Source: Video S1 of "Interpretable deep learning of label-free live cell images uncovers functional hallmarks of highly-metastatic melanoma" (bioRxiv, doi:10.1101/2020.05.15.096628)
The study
The authors film melanoma cells by phase contrast, crop out single cells, and train an autoencoder (a neural network that compresses each image into a set of numbers). They test whether these numbers carry information about the functional state of the cells.

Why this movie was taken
It shows the raw material given to the network. The cells are human melanoma cells from patient-derived xenografts (tumours passaged in mice), plated sparsely on a thick collagen slab. Which xenograft each cell comes from is not stated. There is no fluorescent marker; the contrast is phase contrast (20x/0.8 NA), and the colour tint is not explained and should not be read as a label. The movie opens on one enlarged cell and ends with seven separate crops in two rows, four above three. Crops used for the network are 70 x 70 µm; enlargement in the movie is not stated. Recordings were taken at 1 frame per min for at least 2 h, but the movie has no clock or scale bar, and how its frames map to real time is unsure.

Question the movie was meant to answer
What do individual cells look like, and what, if anything, changes in their outline, surface, interior or position over time?

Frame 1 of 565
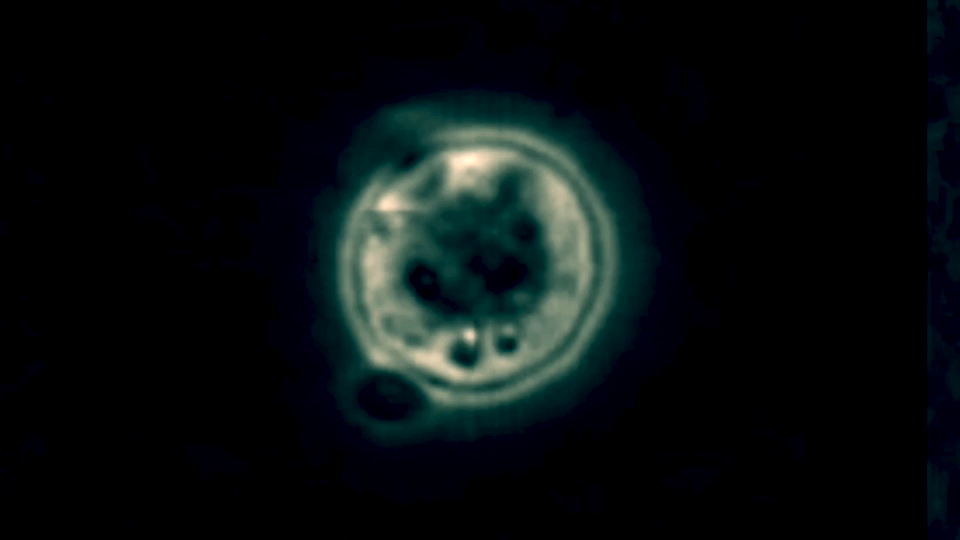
This melanoma cell sits on soft, thick collagen, where its shape depends on a contest between the actomyosin cortex pulling the surface taut, internal pressure pushing outward, and integrin adhesions that would spread the cell if they gripped the fibres. In other work, melanoma cells on or in soft collagen often stay round and bleb: the membrane detaches from the cortex or the cortex tears, cytoplasm bulges out, and actin reassembles beneath the bulge and pulls it back, typically within a minute or two. At one frame per minute, a single bleb could come and go between images. The experiment asks whether such unlabelled shape, texture and dynamics carry information about a cell's functional state.

Here the cell is rounded and apparently weakly spread, with a nearly circular outline and no lamellipodium or long protrusion, which suggests that cortical tension dominates. A small, smooth, dark lobe at its margin is probably a bleb, though an attached vesicle or debris would look similar; a shallow indentation interrupts the outline elsewhere. Inside, a broad dark central region probably includes the nucleus and crowded organelles, and discrete dark bodies near the periphery may be vesicles, lipid droplets or pigment granules. Phase contrast cannot identify them, and its halo exaggerates the rim. Rounding for mitosis remains possible, but no chromosome plate is evident.

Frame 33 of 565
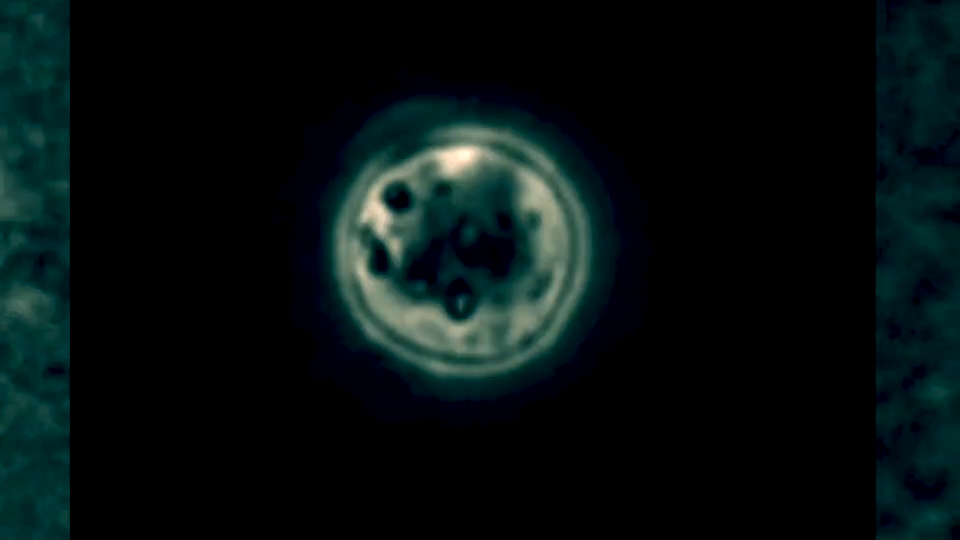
The cell keeps its cortex taut and stays round while its cytoplasm is actively stirred. The marginal lobe is still present early in the interval, then disappears, leaving a smooth rim. This fits a bleb pulled back by reassembled actomyosin, but no intermediate stage shows retraction, so a shed vesicle or drifting debris remains possible. No new lobe or spreading edge replaces it, and the slightly smaller cell reflects the view zooming out.

Inside, the dark bodies change position and grouping repeatedly, while the broad central mass stays put. One flattened body lies against the cortex beside the indentation through most of the interval, perhaps a vacuole or droplet squeezed there. The indentation holds its place, which argues against the whole cell simply rolling. Microtubule motors and cortical contractions probably move these organelles, although some may only pass in and out of focus. So the interior is changing more than the outline.

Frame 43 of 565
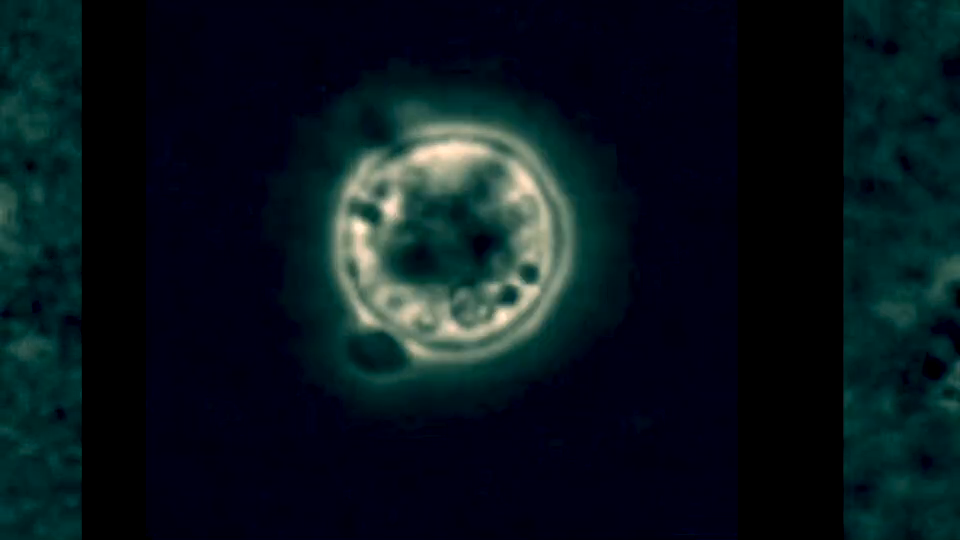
The cell keeps its taut, round body but now carries a smooth, dark lobe on its margin, opposite the region where small vesicle-like bodies are collecting. The lobe is absent until the last step and then appears at full size. A bleb fits: where the membrane loses its hold on the cortex, pressure can inflate it within seconds, faster than this sampling. The background brightness shifts at the same step, however, so a skip or restart in the clip could also produce the sudden change.

The indentation noted earlier is probably the base of a second, faint bulge, since a pale dome spans it throughout and looks smaller and darker at the end.

Inside, the flattened body beside the cortex stretches into a crescent and then shortens, suggesting a deformable vacuole or several vesicles clustering. Discrete bodies gather along another stretch of cortex, probably by motor transport or cytoplasmic flow. The cell shows no adhesive spreading.

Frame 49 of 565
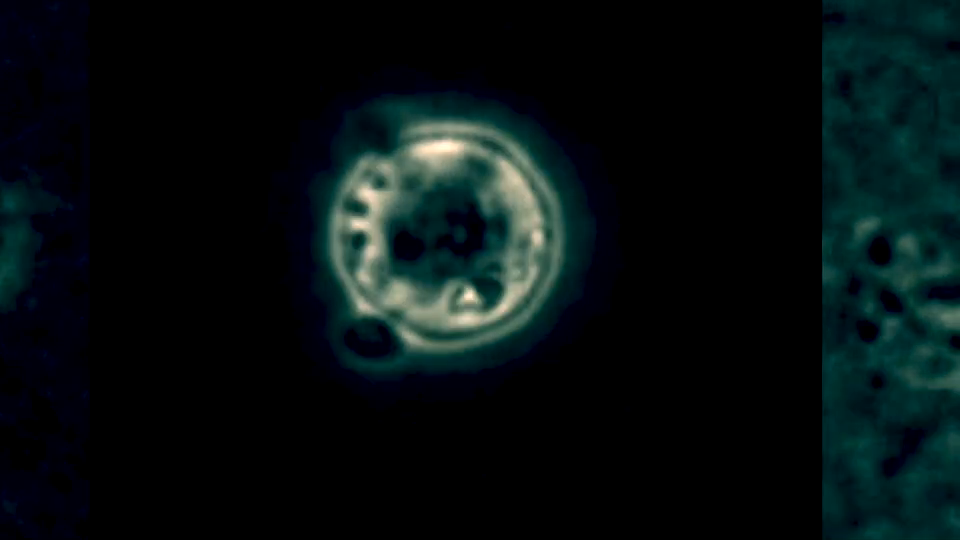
The cell keeps its round, tensed shape while its organelles keep reshuffling beneath a quiet surface. The marginal lobe holds its position and size in every frame, with no swelling, retraction or new lobe beside it. If successive frames are about a minute apart, that is long for an ordinary bleb, so I would weaken the earlier reading: a stalled bleb, attached vesicle or debris is now at least as likely. The gap in the rim also persists, although the pale dome over it fades.

Inside, the dark bodies along the cortex between lobe and gap regroup from a loose cluster into a short row. On the opposite side, a distinct pair breaks up and is lost, perhaps by moving out of focus, while a refractile vesicle cluster nearby changes form and gains a dark body. The central mass changes texture but stays put. Motor transport and cytoplasmic flow probably drive this, too fast here to follow individual bodies.

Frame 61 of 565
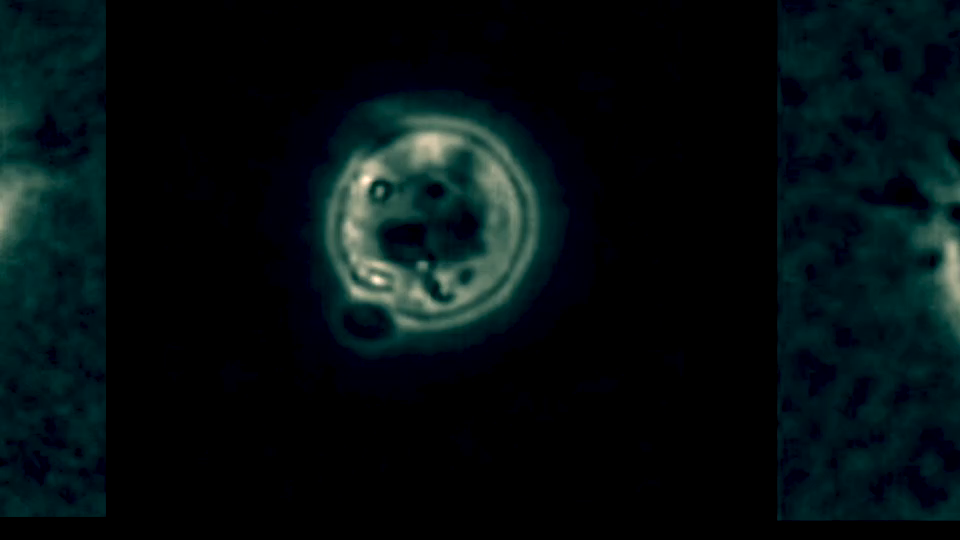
The cell keeps redistributing its organelles inside a cortex that barely changes, so motors or cytoplasmic flow probably move the contents without cortical tension giving way. The short row of bodies along the cortex breaks up early. In its place a ring-like vesicle appears, stays near that stretch of cortex for several frames, and ends sharply outlined and farther from the rim, if it is one vesicle throughout. Across the cell, the large dark body lingers near the cortex, then is lost against the central mass, while refractile granules spread along the cortex nearby.

The last step is the largest: the central mass looks more broken up, with a separate round body, and bright elongated structures lie at the lobe's base. Overall contrast also falls, so a focus change or time skip could contribute.

The lobe neither inflates nor retracts, further weakening the case for an ordinary bleb, and the rim gap persists. The cell shows no spreading, and its apparent shrinkage follows the zoom.

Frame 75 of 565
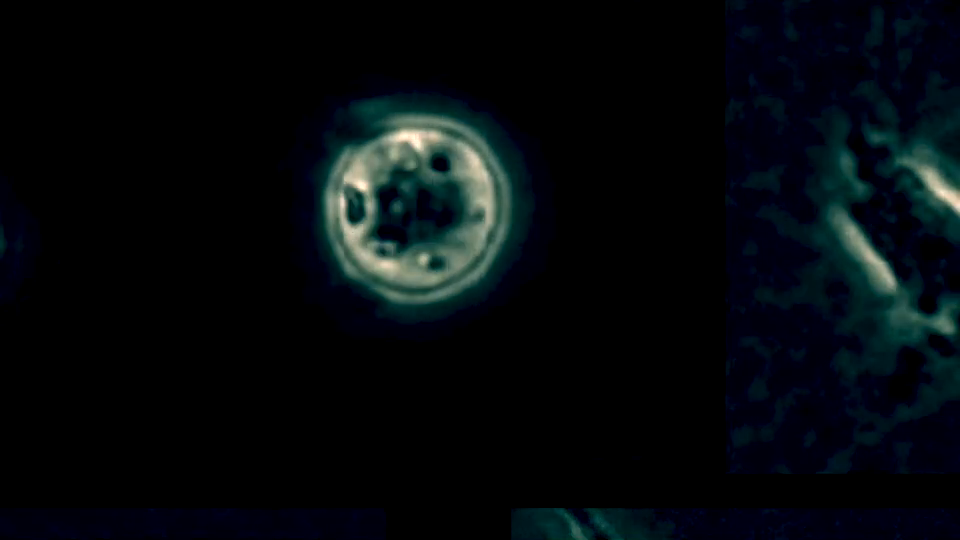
A second melanoma cell entering view shows what the round cell lacks: an outline that remodels, probably through actin-driven protrusion and changing grip on the collagen. Its visible margin starts broken, becomes a smooth convex arc midway, then kinks and gives way to a straight flank. By the end, two bright flanks border a dark, textured body with a ragged, fainter end between them. Loss of the bright halo there suggests that the edge is thinning and spreading, though only part of the cell is visible and the view is zooming out.

The round cell stays taut. Its marginal lobe is unchanged through most of the interval, then vanishes in one step, leaving a smooth rim. From about frame 63 the cell repeats its opening frames almost image for image, so this is the loss already seen near frame 8, replayed, and not a second event. It falls well after frame 42, where the clip probably restarts, so the loss itself seems to be recorded; fast retraction, detachment or a gap in recording could each explain the missing intermediate. The ring-like vesicle's early loss is new, but the reshuffling bodies and the dark oval forming beside the cortex belong to the replay.

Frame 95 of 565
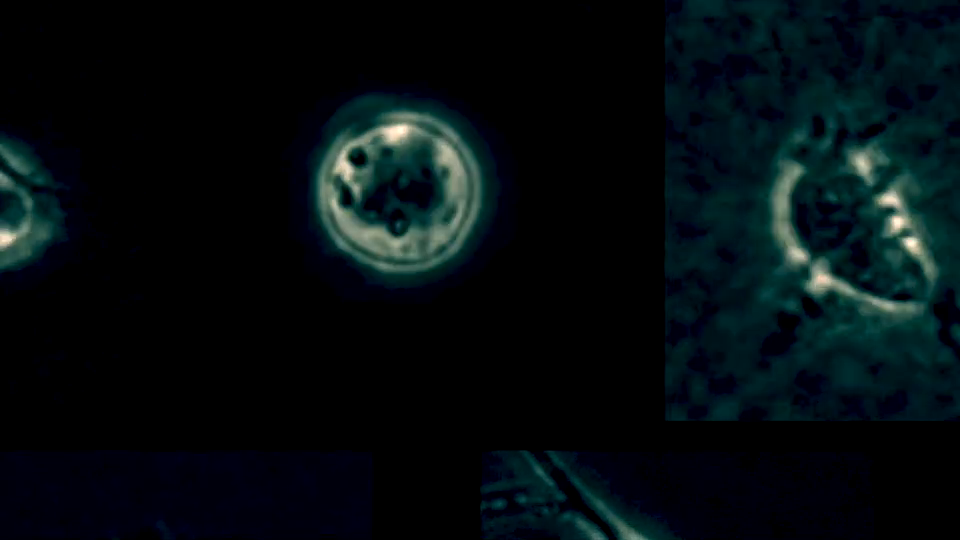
The second melanoma cell keeps reshaping its edge, pulling it in at one place and loosening it at another, probably as local actomyosin contraction competes with protrusion and grip on collagen. Its ragged end closes into a smooth, rounded cap within a few frames, so the thinning there was brief and did not become sustained spreading. The flank then kinks around a bright spot that persists for several frames, possibly an anchorage to collagen, and a gap opens beside it. In the last steps the cap becomes broken, bright beads line the opposite flank, and the body looks broader, narrowing to a corner. Small blebs, ruffles or a focus change could explain the beads.

The round cell remains taut and its lost lobe does not return. The oval body that loses its clear outline, the dark body settling along nearby cortex and the ring-like vesicle near the central mass all appeared in the same order about 63 frames earlier. This is replayed footage, so it adds no new evidence that organelles keep moving while the cell stays unspread.

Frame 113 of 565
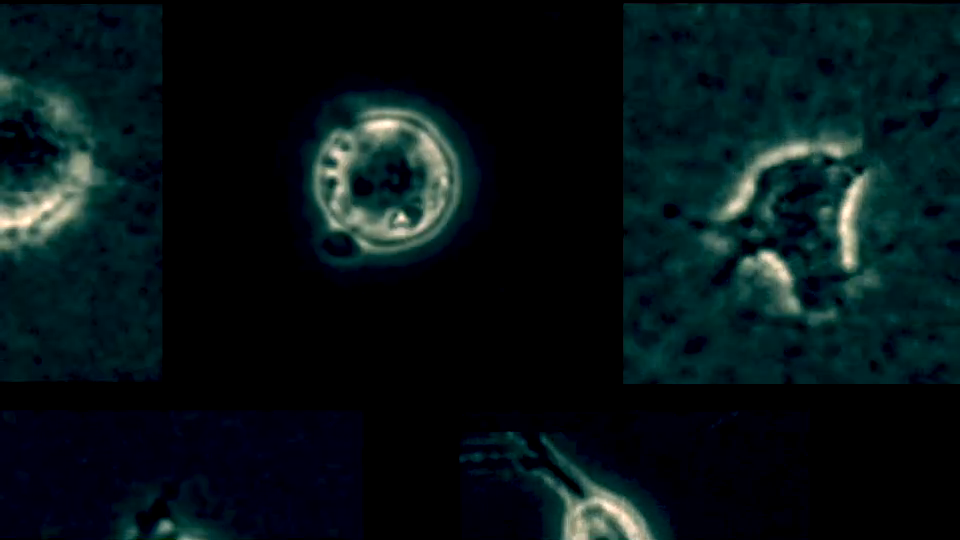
The second melanoma cell changes its axis of shape: it draws in a tapered end and becomes compact and many-cornered. It first narrows into a teardrop, then shortens as one flank notches inward, and ends with smooth bright flanks, one concave, between dim, broken corners. Local actomyosin contraction probably pulls the edge taut between corners that grip collagen; dark strands beside one corner may be thin protrusions or displaced fibres. Newly revealed below, another cell has a rounded body and a long, persistent process that appears split at its far end, suggesting polarised adhesion to the matrix.

The round cell's lobe returns at full size in one step, the rim gap reappears, and organelles again form a row along the cortex between them. This repeats the sequence that began at frame 42, so the lobe's arrivals probably mark where the clip restarts and are not good evidence of repeated blebbing.

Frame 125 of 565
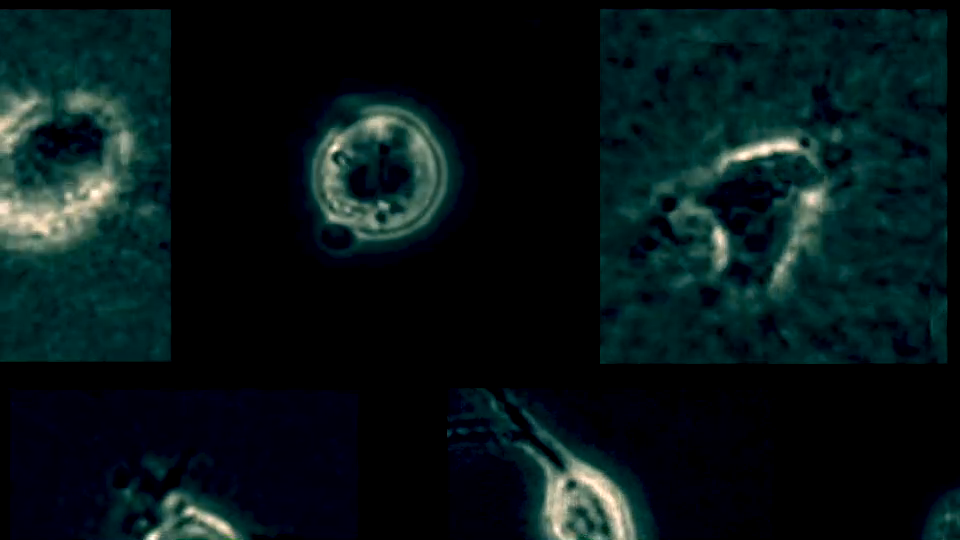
The second melanoma cell loosens one side of its edge, pulls that side back in, then starts to open again, so its shape probably reflects alternating protrusion and contraction rather than steady spreading. One flank loses its bright halo and breaks into patches, as expected if the edge thins and flattens onto collagen. The opposite, concave flank stays bright throughout, suggesting a contractile arc held between gripping corners. The cell then becomes wedge-shaped, draws its broken end into a smooth, rounded tip, and within one step that tip opens again between two flanks. Dark strands persist beside one corner; thin protrusions or pulled collagen fibres remain equally plausible.

The newly revealed cell keeps its long process, evidence of more stable polarity, while another in the same row carries short, dark, branching projections.

The round cell's vesicle row again gives way to a ring-like vesicle and a fragmented central mass, strengthening the looping interpretation; this is probably replayed footage, not new organelle movement.

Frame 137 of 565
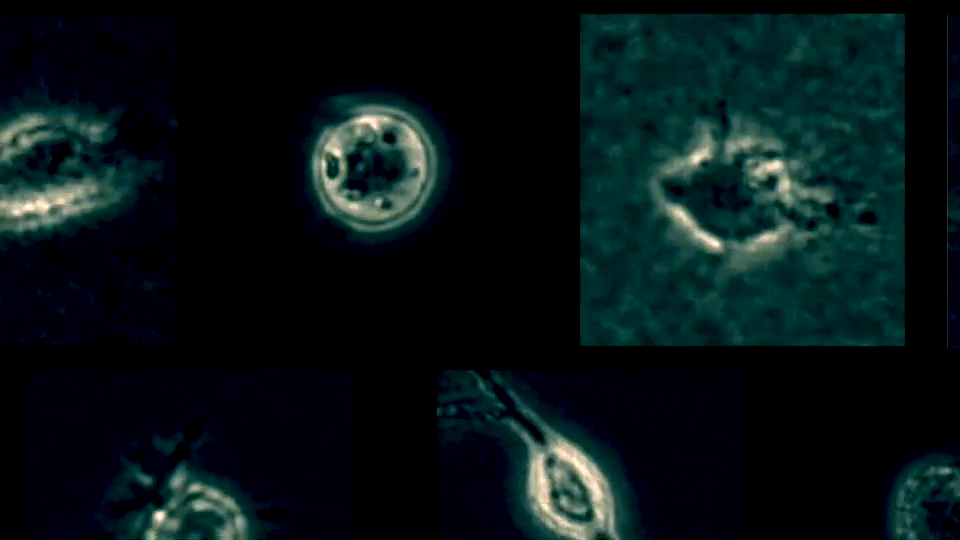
The second melanoma cell turns its long axis by reshaping its edge, probably as contraction straightens one flank while protrusion advances the opposite end. The concave bright flank of the wedge is replaced by a straight one meeting the next at a sharp corner, as if pulled taut between gripping points. The open end then extends sideways into a hooked tip, the corner rounds off, and the body becomes an oblique lens. Small dark bodies and strands persist at the far corner, which may be a trailing attachment or ruffles.

Near the end this cell abruptly becomes compact, with beaded strands on one side. A partly visible cell beside the round one changes at the same step from a broad, rounded body to an elongated one, with a background shift. Neither shows an intermediate, so a gap in recording is as likely as sudden remodelling and the speed of either change cannot be read.

The round cell's lobe vanishes again and its dark oval body reappears beside the cortex, as expected from replay. The cell with the long process keeps its polarity; as more of it comes into view, its other end also tapers, suggesting a bipolar, spindle-like form.

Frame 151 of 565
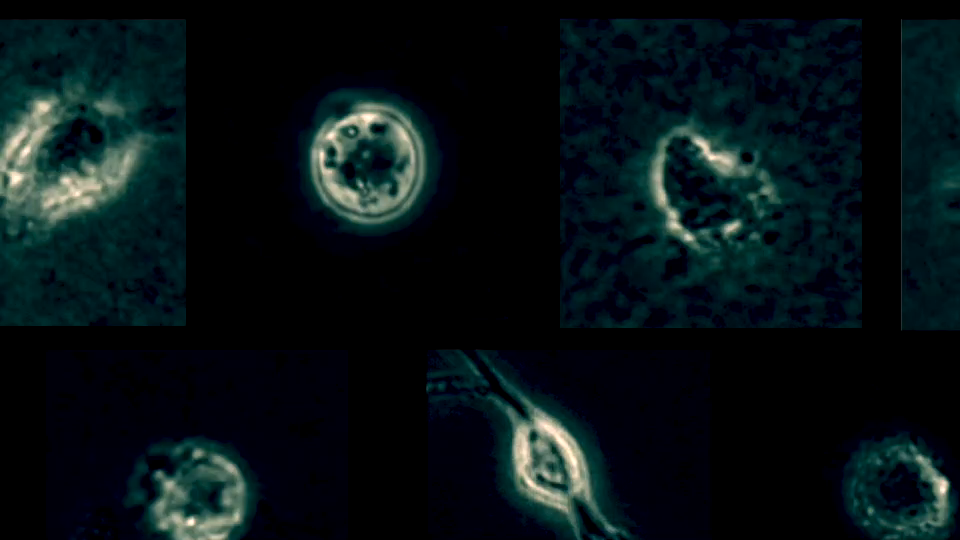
Two of these melanoma cells give up their projections and become more compact, probably as actomyosin contraction draws them in while grip on the collagen weakens. The cell beside the spindle first carries dark, branching projections; they shorten into a clump by mid-interval, leaving a rounded body with dark lobes on that side, perhaps retracted stubs or blebs. The cell with beaded strands loses most of them, becomes a smooth oval, then notches inward along one flank in the last step while its far edge turns granular.

The spindle cell keeps its shape, and its second end now shows a forked process, confirming a bipolar form with stable adhesion probably at both ends.

The partly visible cell on the other side of the round one, a different cell from the notched one, stays elongated between two bright flanks for most of the interval. In the last three or four frames its end broadens and the flanks lose their clean outline, suggesting that the tension holding its axis has relaxed, although part of the body is still out of view. The round cell's organelles repeat earlier footage.

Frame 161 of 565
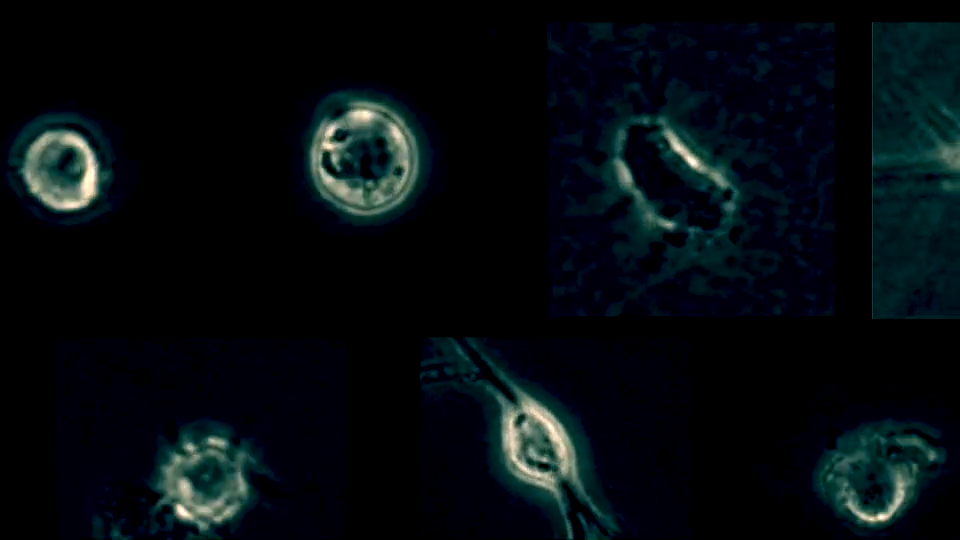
The melanoma cell with the notched flank lengthens along an oblique axis. The notch opens out, two nearly parallel bright flanks form with open ends between them, and the ends largely close by the last frame. Contraction probably pulls both sides taut between end adhesions; dark strands ahead of one end are brief and may be thin protrusions or collagen fibres.

The granular cell's rim brightens on one side over a few frames, then throws out a curved lobe beside a bright crescent within a single step. The gradual lead-in favours a real ruffle or bleb, though a short gap in recording could sharpen its onset. The spindle cell barely changes, so its polarity remains the most stable here.

Two other cells reset. The broad, broken cell beside the round one is abruptly replaced by a small, round, refractile one, and one step earlier the lobed cell becomes a ring with short spikes around it. With no intermediates, both are probably clips starting again, not evidence of sudden rounding or spike growth. Straight strands in the crop entering at the far side may be long processes or aligned fibres.

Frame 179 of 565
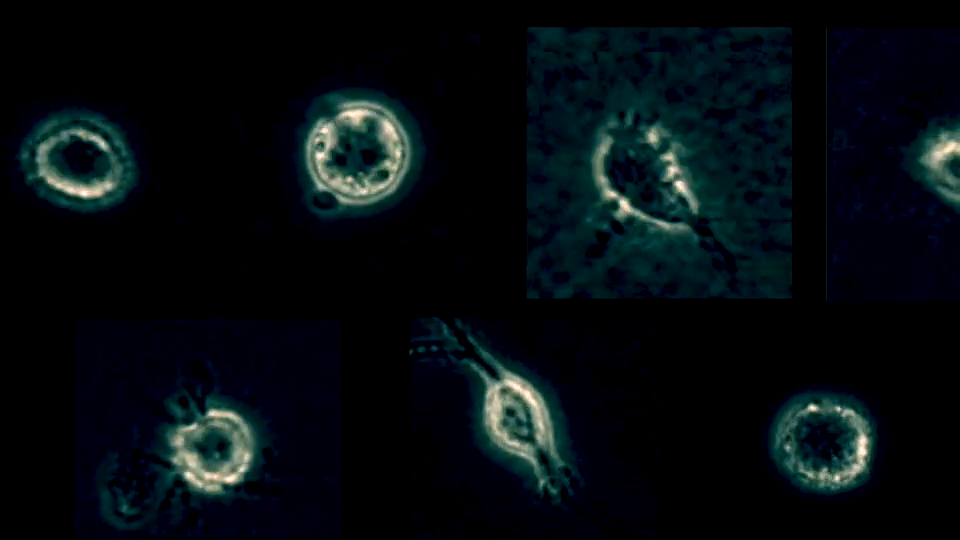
The small refractile melanoma cell begins to flatten, probably as new adhesions let its cortex relax onto the collagen: it turns gradually from round to oval while its pale margin widens. The oblique cell makes itself asymmetric, breaking one long flank into beads while the opposite one draws up to a point, and ends as a broad teardrop with dark, thin extensions beyond the tip and another corner. These may be tethers to collagen or displaced fibres. This repeats frames 78 to 96 step for step, so it is the same event seen in fuller view.

The round cell's lobe returns in one step, and about two frames later the spindle's long fork is replaced by a short, blunt end while the granular cell jumps to a larger disc. The near coincidence marks a restart of these clips. Retraction is therefore doubtful; a restart would instead mean the process lengthens during the clip, so the spindle's polarity is stable but its reach is not. The blunt end then frays again.

The ringed cell's short spikes thin out while dark projections grow from one flank, consistent with protrusion into the matrix or pulling on fibres.

The granular cell has already lost its curved lobe before the restart, which fits reabsorption by its cortex; its smooth-edged disc afterwards belongs to the clip's beginning.

